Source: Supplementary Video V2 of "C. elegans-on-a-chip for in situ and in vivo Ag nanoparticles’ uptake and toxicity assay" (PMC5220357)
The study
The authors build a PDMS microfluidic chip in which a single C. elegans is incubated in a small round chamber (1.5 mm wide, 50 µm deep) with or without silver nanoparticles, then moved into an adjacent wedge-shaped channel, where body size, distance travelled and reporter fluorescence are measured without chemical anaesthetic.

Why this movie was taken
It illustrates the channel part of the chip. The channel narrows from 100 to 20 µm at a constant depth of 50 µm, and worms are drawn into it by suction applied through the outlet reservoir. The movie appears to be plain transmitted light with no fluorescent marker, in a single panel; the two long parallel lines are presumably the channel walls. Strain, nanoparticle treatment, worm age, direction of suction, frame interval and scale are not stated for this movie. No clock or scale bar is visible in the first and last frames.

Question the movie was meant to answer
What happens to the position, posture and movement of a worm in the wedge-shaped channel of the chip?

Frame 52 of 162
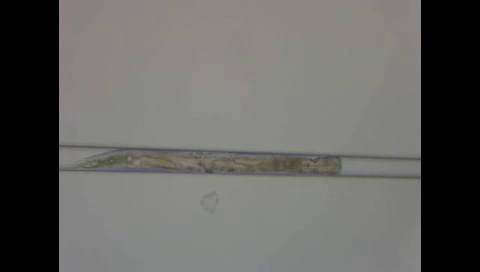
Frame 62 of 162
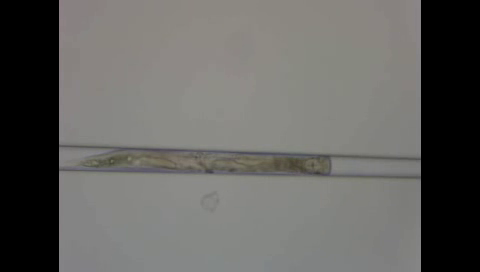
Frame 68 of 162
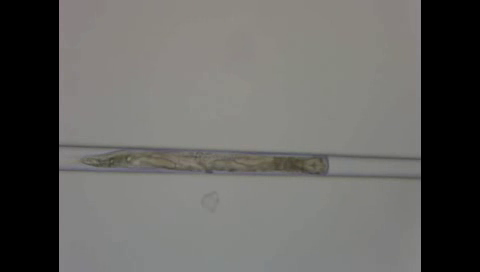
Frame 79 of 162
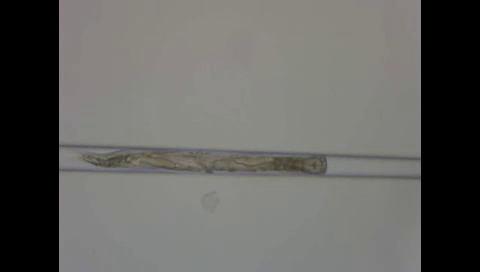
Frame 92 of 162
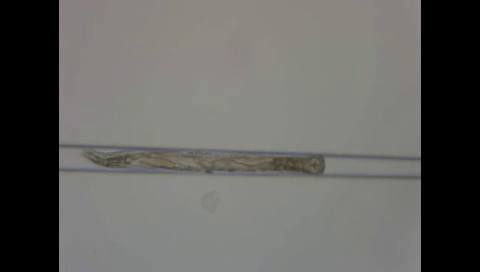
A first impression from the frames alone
The front edge and the pharyngeal bulb move toward each other until the bulb almost touches the front. Seen: the front edge retreats while the grinder advances, and the space ahead of the bulb shrinks to a small fraction of its earlier length without reopening. Simple suction, sliding or backward crawling should move both landmarks the same way. Inference: the head folds out of the image plane, so the visible front edge becomes the outside of a bend. Ordinary crawling bends are dorsoventral, within the plane of a worm lying on its side. A held depth-wise fold in a channel only 50 µm deep is therefore unusual, unless the worm has rolled. It would also bias length measurements made in this device. Axial head compression or partial retraction is an alternative that one focal plane cannot exclude.

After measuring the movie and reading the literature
Clamped worm appears to fold its head back
In the one trapped worm filmed, the head appears to tuck back over or under the body in a narrow tapered channel, so the worm looks 9-12% shorter although its middle hardly moves at first.

One worm, one event. No focal stack exists, so the fold itself is inferred and its cause is untested.

The worm starts extended, head toward the narrow end of the wedge. From about frame 45 the head seems to vanish. The front edge retreats from x=353 (frame 42) to 331 (frame 62) and 327 (frame 83) while the grinder moves forward from 309 to 317. The gap closes from 44 to 10 px, then 4 px by the end. In the fast phase the midbody moves no more than 0.5 px, so this is not sliding or backward crawling. After frame 65 the grinder no longer advances, and later both landmarks drift tailward.

Where does the head go? Compression or retraction should pile material between bulb and front. Instead new darkness appears behind the bulb, before sharpness changes at frames 65-75. After correction for tissue movement, 9 of 11 bins there darken by frame 66, against 0 of 30 control bins along the body, and the onset travels tailward (rho about -0.9). With the bulb-to-front excess falling, this favours a head lying back over or under the body, about 0.8.

Three measurements limit that. The travelling order is not significant in uncorrected data before the focus step, and is weaker when stretched tissue is allowed to lighten. Between 39% and 86% of the lost absorption is recovered behind the bulb at frame 64, depending on the correction. And darkening tailward of about x=288 comes far earlier than a 48 px fold predicts, so focus or a longer head must contribute. New darkness behind the bulb is robust; smooth travel of the head tip is supported, not established.

Whether the worm turns actively or buckles under flow, whether it has rolled, and whether the head goes above or below cannot be read.

Projected length falls 9% (frames 42-83) and 12% (31-162). The paper's AgNP difference on the chip is of similar size, 88.1% of control. One worm cannot show that those data are biased. Most figure worms look extended; one end of the AgNP worm in Fig 1b is curved in plane.

The paper does not report the fold in the text read, any of its six figures or the supplement text. The nearest paper opened, PMC8327290, already treats head-to-tail turning as something trap channels must be sized to prevent. What is left as new is one clear example of apparent folding in depth in a tapered clamp, with its cost in apparent length.

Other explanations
1. Head bent out of plane or curled at the front but not lying back over the gut: about 0.1. FOR: fits frames 45-55; ordered travel is correction-dependent. AGAINST: new darkness behind the bulb before the focus step, 9 of 11 bins v 0 of 30 controls.

2. In-plane compression or partial retraction of the head: about 0.08. FOR: square front filling the channel; only 39% of lost OD is found behind the bulb with the simplest correction. AGAINST: bulb-to-front excess falls (1.29 at frame 54 to 0.41 at 64) instead of accumulating; the gut-to-bulb segment is stretched, which should lighten it.

3. Sliding or backward crawling: under 0.01 for frames 42-62; midbody moved no more than 0.5 px while the front retreated 22 px.

4. Focus or illumination artefact: under 0.02 for the shortening, since focus changes after frame 65. It probably contributes to darkening after frame 66.

Cause: active turn about 0.5-0.6; passive buckling by flow or pressure about 0.4-0.5. Flow is not visible.

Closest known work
Nearest: PMC8327290 (passages opened). Trap-channel width and height are matched to the larva to prevent 'rotating or turning head to tail'; worms in oversized channels would not stay stable. Same: turning where there is spare room is a recognised problem. Left as new: one filmed example of an apparent fold in depth in a tapered suction clamp, with its effect on apparent length.

PMC7465510 (passages opened): turns in 300 µm channels, immobilisation in 40-20 µm tapers.
PMC6190076 (review, passages opened): tapered traps; trapped worms can still generate body waves.
PMC5030097 (passages opened): omega/delta turns and self-occlusion in planar crawling.
PMC6040744 (passages opened): 3D posture in gel; self-occluded postures excluded.
PMC3578814 (abstract only): 3D worm tracker.
Roll manoeuvres in 3D media: recalled, searched for, not retrieved.

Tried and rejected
Unstraightened front-edge finder: failed at borders and walls. Fixed-threshold tracing of the darkening edge: broken by gut texture. 48 px fold model: direction right near the bulb, timing wrong tailward of about x=288; not claimed. Raw darkening at x 297-306: partly dark gut moving forward. Onset order without correction, or with stretch-lightening in 6-px bins: not significant before frame 66, so smooth travel of the head tip is supported but not established. Gains after frame 66 not relied on because of focus. Ten literature searches found no description of a depth-wise fold in a clamp.

